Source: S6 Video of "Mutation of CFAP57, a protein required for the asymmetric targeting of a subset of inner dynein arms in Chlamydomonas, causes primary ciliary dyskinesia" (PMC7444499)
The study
The authors found a CFAP57 variant in a person with primary ciliary dyskinesia, a disease of motile cilia. They study the protein in patient nasal cells, in normal airway cells with CFAP57 silenced, and in Chlamydomonas mutants.

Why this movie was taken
It belongs to the silencing experiment. Primary human tracheobronchial epithelial cells (hTEC) were transduced with lentivirus carrying an shRNA against CFAP57, selectable with puromycin, and differentiated at an air-liquid interface to form cilia. Companion movies show cells given a non-targeted shRNA. For waveform analysis, cells were lifted off their membranes and imaged on slides by high-speed transmitted-light microscopy; the image is grey and no fluorescent marker is shown. Single panel, played at 1/10 of real speed; a companion movie is at normal speed. Frame rate and scale are not given for this file. Unsure: the caption says CFAP57-silenced, but the main text cites S5 and S6 as controls.

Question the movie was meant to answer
How do the cilia of these cells beat, and what is the shape of their stroke?

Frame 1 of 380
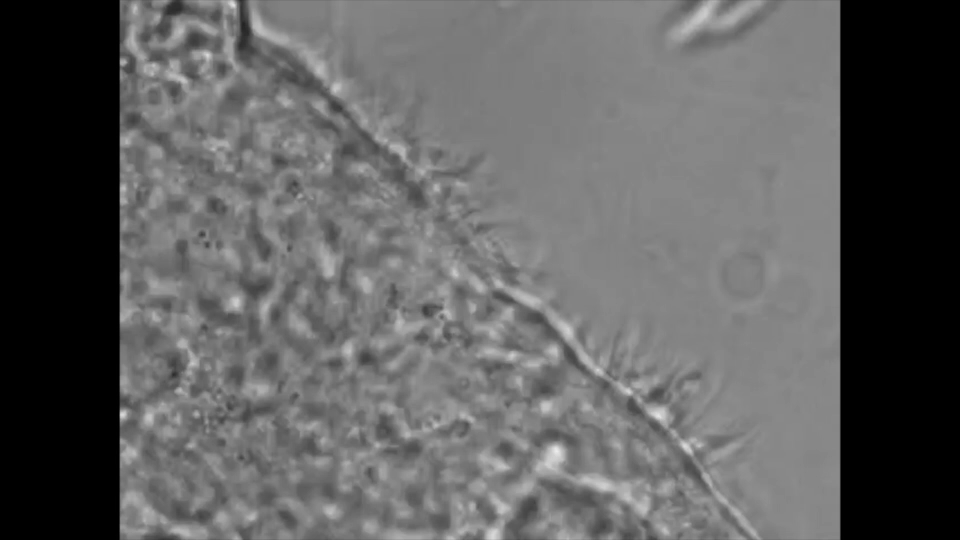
This is a sheet of human airway epithelium lifted off its support, with its edge turned so that the apical surface is seen in profile against the medium. Multiciliated cells carry tufts of cilia along this border, separated by barer stretches that are probably non-ciliated cells or cilia out of the focal plane. Each motile cilium normally contains a 9+2 axoneme, in which dynein arms slide neighbouring microtubule doublets and structural links turn the sliding into bends. In healthy airway, a fairly straight, fast effective stroke alternates with a curled recovery stroke, and together they move mucus. Outer dynein arms mainly set beat frequency, whereas inner arms shape the bend. Work in Chlamydomonas and Tetrahymena links CFAP57 to inner arms g and d (PMC11151096), so its loss might alter waveform more than it stops beating.

The cells have differentiated far enough to build cilia. In the lower tuft some cilia stand nearly straight, while neighbours lean or curve toward their tips, as expected if they are at different stroke phases, though immotile cilia could also be caught in such poses. A single frame cannot show beating. The normal-speed companion is the same recording, also captioned as CFAP57-silenced and as having reduced curvature, and the movies captioned as control show another field. Silenced cells are therefore likelier, although the text citation disagrees and nothing in the image reports genotype.

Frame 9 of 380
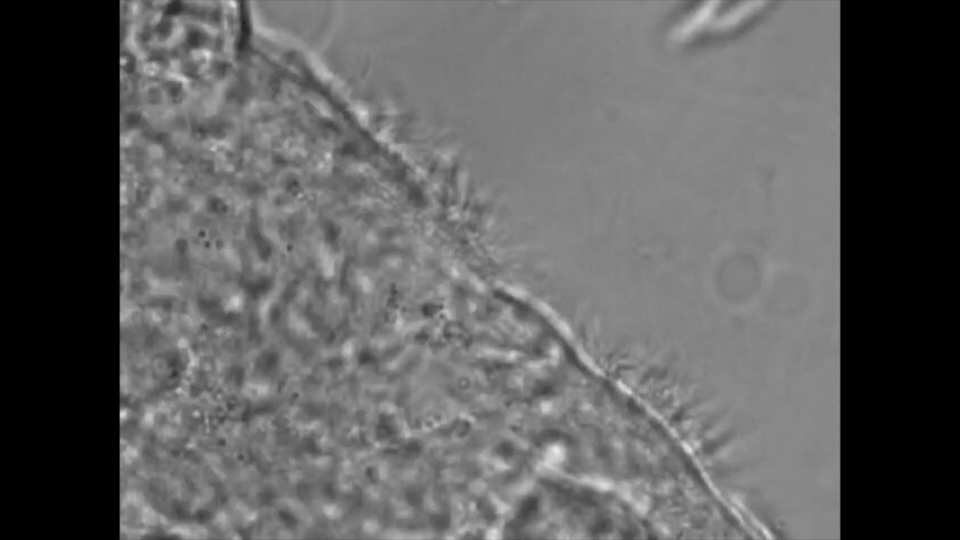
The cilia are beating, which settles the question left open in the first note: both tufts change pose within a few frames while the cell bodies beneath stay put, so the movement comes from bending axonemes and not from drift of the sheet. In the upper tuft, cilia that leaned over along the surface are replaced by a more upright cluster. In the lower tuft, the tall, spread cilia give way to a shorter, more even fringe, with some shafts bent or tilted out of the focal plane. Dynein-driven sliding is therefore being turned into bends on several cells, and differing poses along the border suggest that neighbours are at different phases.

The smooth stretch between the tufts stays bare, which favours a non-ciliated surface there. I cannot yet tell effective from recovery stroke, because single cilia are hard to follow and no full cycle is clear. Motility alone does not settle genotype, since losing a subset of inner arms need not stop beating.

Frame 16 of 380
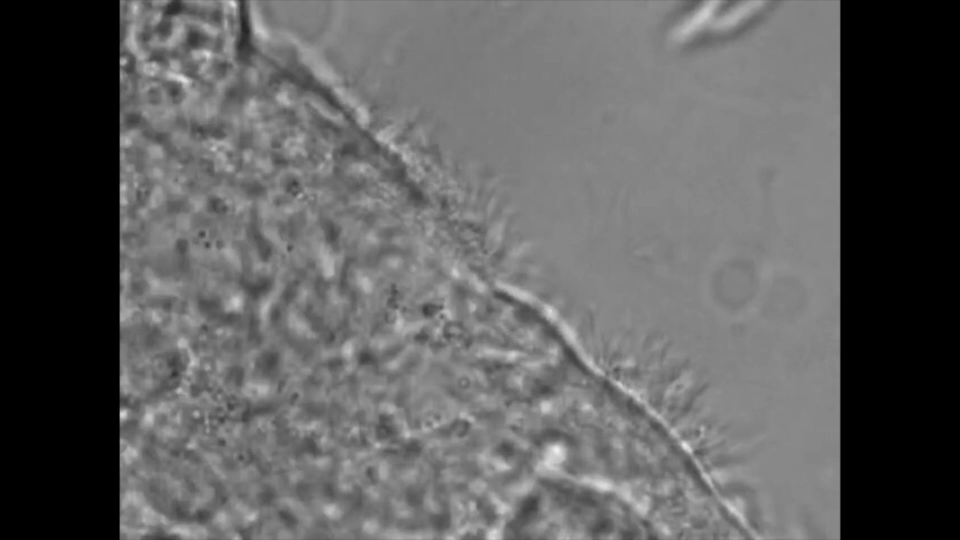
Over this interval the lower tuft moves through another part of its beat. Its compact fringe opens into longer, separately visible shafts, several gently curved with their tips swept over, and then closes into a more crowded, bundled set of cilia. The curvature lies along the shafts, so these axonemes are bending as well as pivoting at their bases, as expected when dynein-driven sliding is restrained along the doublets. Adjacent shafts often share a curve, suggesting local coordination, probably through the fluid between them.

The upper tuft also changes: cilia at its end nearest the bare stretch rise and spread while the cell surface barely moves. The two tufts need not be in phase.

One frame in three repeats the frame before it, so the apparent pauses are not pauses of the cilia, and movements lasting only three or four frames are sampled by two or three real images. Without a single cilium traced through a full cycle, I cannot assign effective and recovery strokes or judge whether bend amplitude is reduced, and the genotype stays open.

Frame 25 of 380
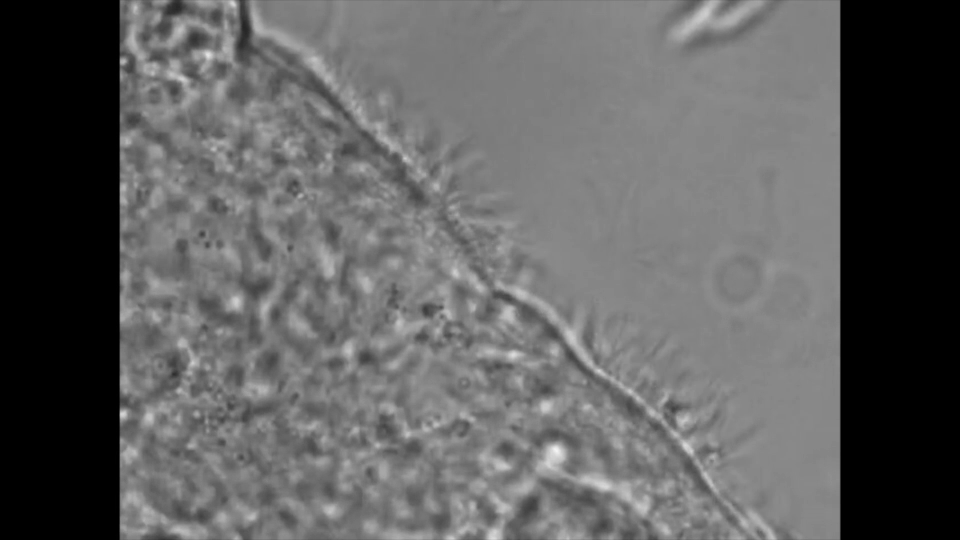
The lower tuft passes through a more legible part of its beat: its cilia straighten together, then some bend again. The crowded fringe first opens into tall, nearly parallel shafts. These gather into leaning groups, and by the current frame a dense cluster in mid-tuft lies low near the surface while cilia on either side remain extended. Neighbours are therefore at different phases within one tuft. This fits local coordination with a phase lag, though I see no clear travelling metachronal wave.

Alternating extended and folded poses suggest that dynein activity is switching between sets of doublets to reverse the bend, as in other motile cilia. The folded cluster may be in recovery, but cilia tilting out of the focal plane would look similar.

In the upper tuft, cilia in the middle fan out as those beside the bare stretch sink lower. The axonemes can evidently reach a near-straight pose, but stroke amplitude is still unmeasured, so the genotype stays open.

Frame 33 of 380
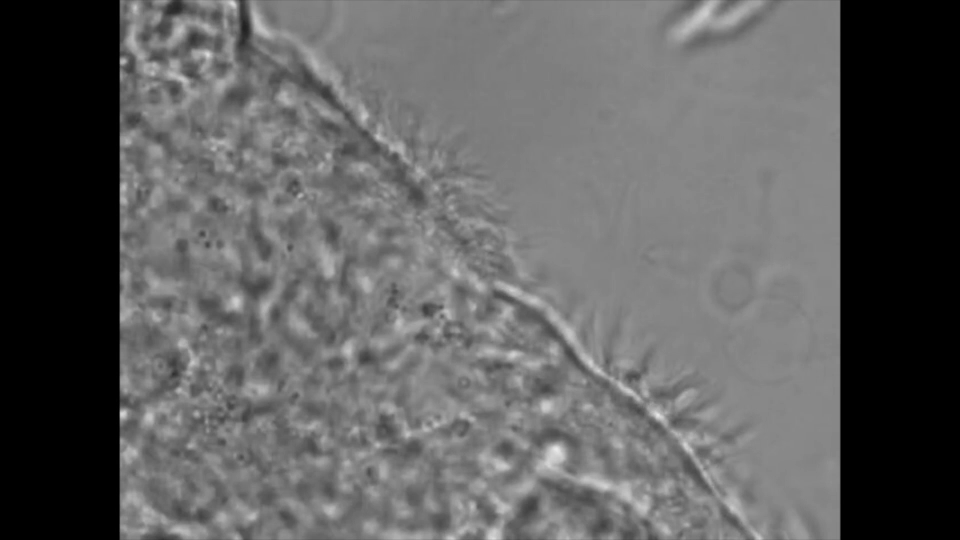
The folded cluster in mid-tuft reverses its bend and re-extends, showing that its low pose was a passing stage of the beat and not a group of immotile, bent cilia. Within about two frames, upright shafts stand where the cluster lay. They initially tilt toward the bare stretch, then swing more gradually past upright to lean away from it, splaying as they go. In healthy airway the effective stroke is usually the faster, straighter one, so the quick extension toward the bare stretch may be effective and the slower swing back recovery. No single shaft is traceable throughout, so the assignment stays tentative.

As these shafts lean over, a new low, folded group appears closer to the bare stretch. The phase may be passing between neighbouring cilia in that direction, a first hint of metachronal coordination, probably through fluid coupling; one instance is not enough to establish a wave.

In the upper tuft, the cilia beside the bare stretch rise again as a dense, curved fringe. Both tufts keep cycling, but amplitude and genotype remain unresolved.

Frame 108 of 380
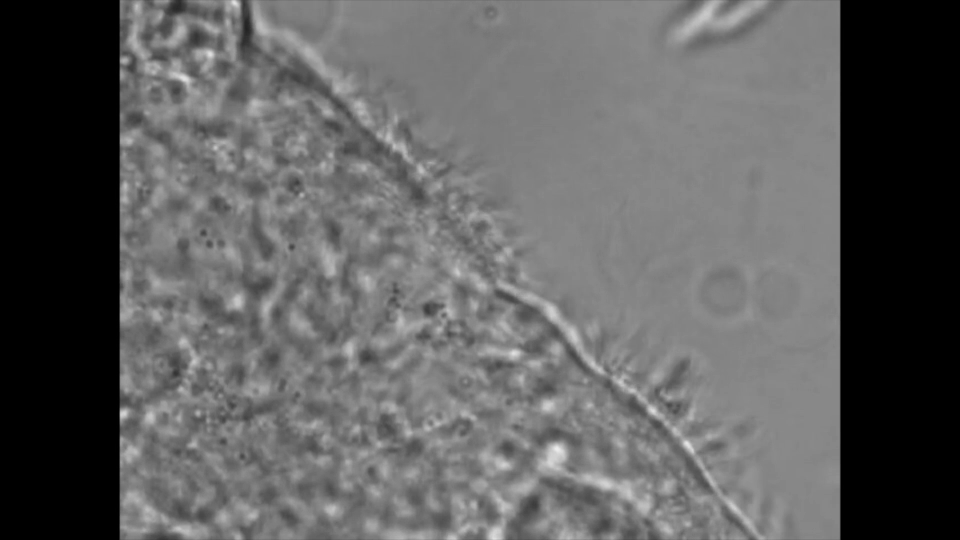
The lower tuft is now cycling regularly. Its cilia return to a compact, raised bundle about 30 frames after the same pose, so dynein activity appears to be switching in a repeatable order, with ATP supply still adequate. The bundle opens within about four frames into tall, nearly straight shafts tilted toward the bare stretch. These shafts then swing more slowly through upright to lean away, shorten into a low fringe, and gather again. This fits a quick extension as the effective stroke and a slower curling return, but bending out of the focal plane could mimic the shortening, so it remains tentative.

The medium keeps the same time. A rounded body suspended off the lower tuft swings toward the sheet and part of the way back about once every 29 frames, closest near frames 40, 68 and 98, while creeping nearer overall. The cells beneath do not swing, so the beating cilia are probably driving local flow.

The upper tuft also keeps beating, and the surface between stays bare. Motility and a large change in pose persist, but without a frame rate or a healthy reference, neither beat frequency in hertz nor genotype can be settled.

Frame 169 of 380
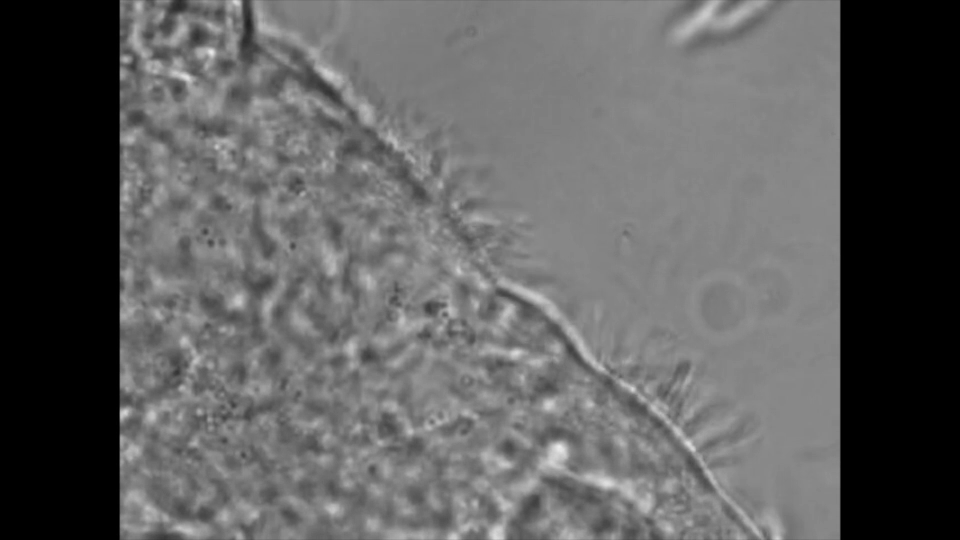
The epithelium is in a sustained, repeating beat: the lower tuft still swings between low, bent poses and tall, nearly straight ones, and the bare stretch stays bare. Its axonemes are therefore still switching dynein-driven bends, with no visible loss of activity or detachment of cilia, so energy supply remains adequate.

Neighbouring groups keep different phases. Mid-tuft shafts gather and lean away from the surface, then lower as cilia closer to the bare stretch curve or fold. Those then rise as cilia farther along fold. This supports local coordination, but not a clean wave in one direction. A similar raised bundle about halfway through the cycle, slightly nearer the bare stretch, belongs to a neighbouring group, because poses in mid-tuft recur only after about 30 frames.

The groups do not share one rhythm. In the upper tuft, cilia beside the bare stretch repeat about every 36 frames, and those at its far end about every 18, twice as fast. The sheet thus holds patches with separate beat rates, as if each cell, or small group of cells, sets its own.

In the upper tuft, cilia beside the bare stretch now stand long and splayed, probably a phase difference and not a lasting change. Bending is clearly preserved, but subtle waveform defects, and thus genotype, remain undecided.

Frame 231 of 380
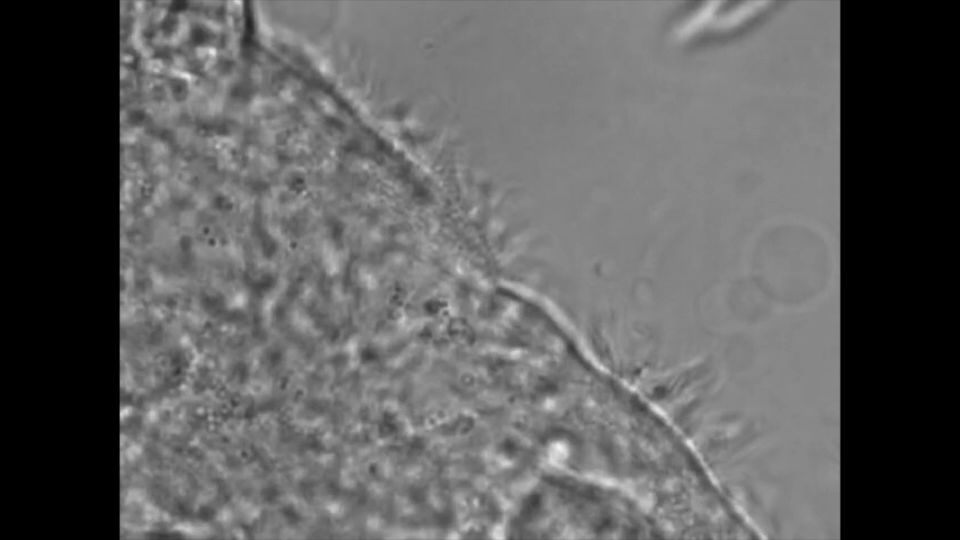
The epithelium is in the same steady beating state after about two more beats of the lower tuft. Both tufts still bend, the stretch between them stays bare, and no group of cilia has arrested, so dynein-driven bending and its ATP supply persist.

In the lower tuft, shafts leaning away from the bare stretch curve over and fold into low, looped groups, then re-extend as tall, splayed shafts before leaning away again about 32 frames later. A particle suspended nearby, off the bare stretch, drifts alongside the sheet toward the lower tuft and most of the way back over the same interval, probably carried by ciliary flow. Together these confirm about 30 frames as one beat here. The particle's largely reversing path hints at limited net transport there, though one particle cannot measure clearance.

Folding appears at several sites, reaching the end farthest from the bare stretch late, so coordination remains local. Tight curling is evidently possible, but that would not exclude partial loss of inner arms, so genotype stays open.

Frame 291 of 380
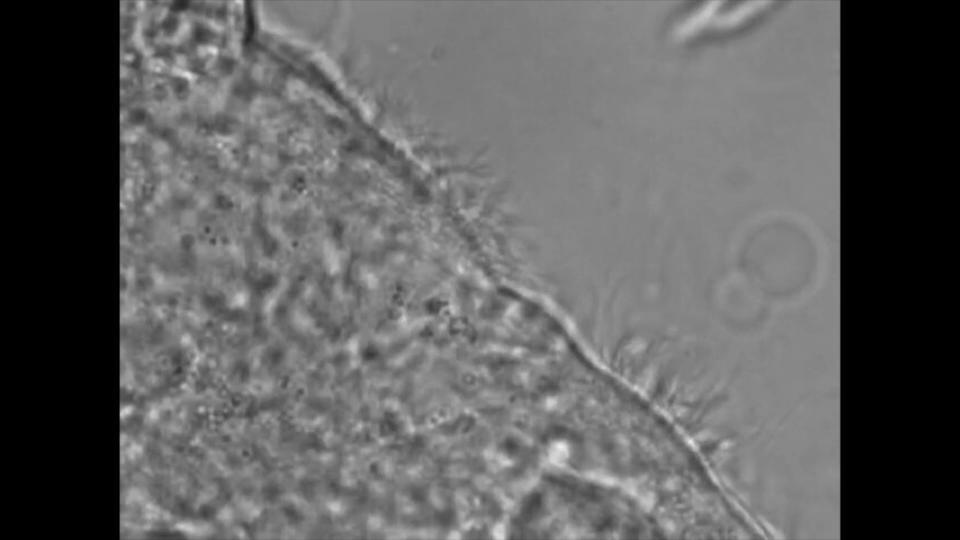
The epithelium is still beating at a sustained steady state: both tufts pass through extended and folded poses and neither has arrested, so dynein-driven bending and ATP supply persist. In the lower tuft, folded groups lie low against the surface near frames 263, 275 and 287, about 12 frames apart. The poses at any one site do not recur at that interval, however, but only after about 33 frames. Neighbouring groups are therefore probably folding in turn within one beat.

Phases remain local. The far end now holds a folded group while mid-tuft shafts stand taller and those beside the bare stretch curve over. In the upper tuft, cilia sweep over the bare surface and then splay again.

A pale particle off the lower tuft ends the latest 32 frames close to where it began, but not because it is stuck. It moves toward the sheet until about frame 267, swings back out by 276, and then settles nearer again. This to-and-fro takes about one beat and suggests ciliary flow that largely reverses at that distance. Weak net transport does not by itself show a CFAP57 defect.

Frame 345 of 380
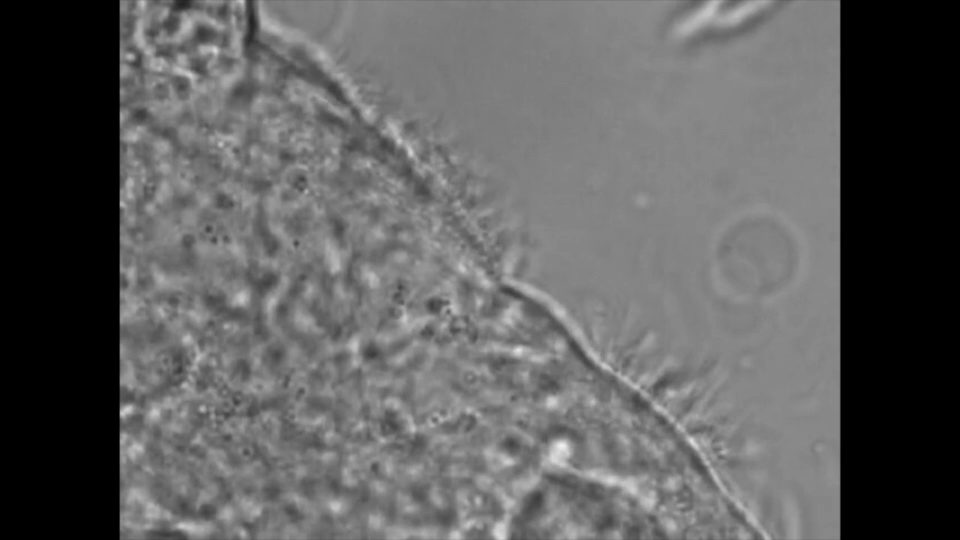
The epithelium keeps up its steady beat: both tufts still bend, the stretch between them stays bare, and no group of cilia has arrested. In the lower tuft, low, folded groups appear near frames 313, 325–329 and 341, with taller shafts in between, while the raised mid-tuft bundle forms at 303 and again only at 335. The full beat is thus still about 32 frames, and the folds in between belong to neighbouring groups or to another phase of the same beat. In the middle fold, the cluster builds over roughly 8–12 frames, whereas the shafts rise again within about four, so bend reversal looks quicker than curling. That fits a slow recovery curl followed by rapid extension, but no single cilium can be traced.

The pale particle fades from view near its old place by about frame 300, more likely leaving focus than being swept off, while another comes into view farther from the sheet. A rounded body and its smaller partner offshore also drift and change alignment slowly, consistent with gentle ciliary flow or shear. Net clearance and genotype remain undecided.

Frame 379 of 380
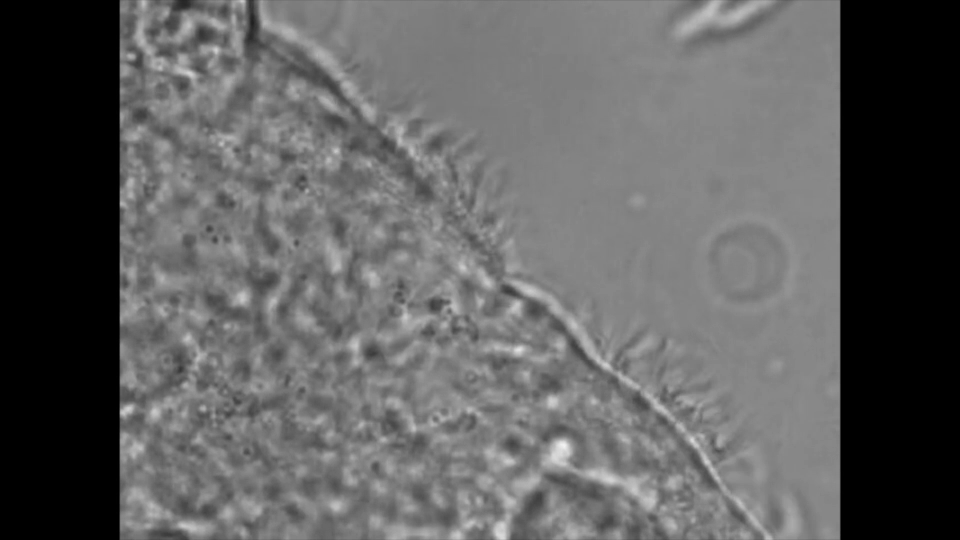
The epithelium ends the movie still beating, with both tufts cycling and the surface between them bare. In the lower tuft, mid-tuft axonemes fold low by frames 351–356 and the fringe has reopened by 362. Near the bare stretch, shafts stand tall and nearly straight at 368–373, then lean away with hooked tips by 379, so dyneins are again turning extension into a curl. The fold appears in mid-tuft at 368 and farther from the bare stretch at 373, which weakens my early hint that phase travels toward that stretch. The upper tuft also goes from low to long and curved.

Offshore, a small particle moves outward while the rounded body shifts slightly toward the sheet. Opposite movements argue against bulk drift alone and favour local ciliary flow.

These cilia can extend fully and curl tightly. That excludes arrest, but not a subtle inner-arm defect; without a matched control and calibrated single-cilium traces, genotype remains undecided.

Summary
Airway cilia beat because axonemal dyneins slide neighbouring doublets and structural links turn the sliding into bends. In this lifted epithelium, two ciliated tufts flank a stretch that stays bare throughout. Both tufts are moving by frame 9 and still beating at 379, with no arrested group, so dynein activity and ATP supply persist. In the lower tuft, cilia extend almost straight, lean away from the bare stretch, curl low and rise again (frames 25–33, 368–379). Neighbours keep different phases, with no consistent wave direction.

The beat rate is set patch by patch. Poses in the middle of the lower tuft recur about every 30 frames, and those at its end beside the bare stretch about every 34. In the upper tuft the near end takes about 36 frames and the far end about 18. These rhythms hold from start to finish. The 12–14-frame folds in mid-tuft are not a separate beat, because no pose recurs at that interval; they are probably neighbouring groups folding in turn. One frame in three is a repeat and was left out of this timing. The border's slow advance into the medium is drift of the whole sheet, slow at first and then fairly steady.

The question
The movie answers this partly. The cilia beat continuously, with full extension and tight curling in at least some of them: frames 25–33 show folding and re-extension, 108 a raised bundle, and 368–379 straight shafts becoming hooked. The likely stroke is a quick, straight extension toward the bare stretch, then a slower curling return. In mid-tuft the outer parts of the shafts do travel mostly toward the bare stretch, but the tuft's end shows no such bias and no single cilium was traced, so this remains tentative. If the recording was made at 200 frames per second, as the nasal-cell movies were, the lower tuft beats at about 9–10 Hz, and the upper tuft at about 8 Hz near the bare stretch and 17 Hz at its far end. Curvature and amplitude are unmeasured.

The normal-speed companion is the same recording, captioned as CFAP57-silenced with reduced curvature, so these are more likely silenced cells than controls. The image itself cannot show silencing, and beating does not exclude a subtle inner-arm waveform defect.

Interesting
1. Neighbouring patches beat at different rates, the far end of the upper tuft twice as fast as its near end. Cells may set their own frequency, or the slow patch may be loaded or damaged by lifting. The difference is clear; its cause is unknown. In one non-targeted field, slowed in the same way, the ciliated edge repeats about every 20 frames, but one field each cannot separate genotype from cell-to-cell variation. Mapping local frequency over many silenced and non-targeted fields would decide.

2. Mid-tuft cilia appear to rise within about four frames but fold over 8–12. Bend reversal may be faster than curling, as in a normal asymmetric stroke. Confidence is low, since four frames hold only two or three real images. Measuring curvature along shafts in silenced and non-targeted cells would test whether CFAP57 affects either phase.

3. Offshore, a rounded body swings toward the sheet and back about every 29 frames through the first half, matching the lower tuft's beat while the cells stay still. Ciliary flow is therefore the likely driver. The large body seen from about frame 180 is a different one from the two smaller bodies side by side at 108; a smaller one passes behind or in front of it by 379. They may be cell debris or shed vesicles. Bead tracking before and after stopping the cilia would measure how much flow is net transport.

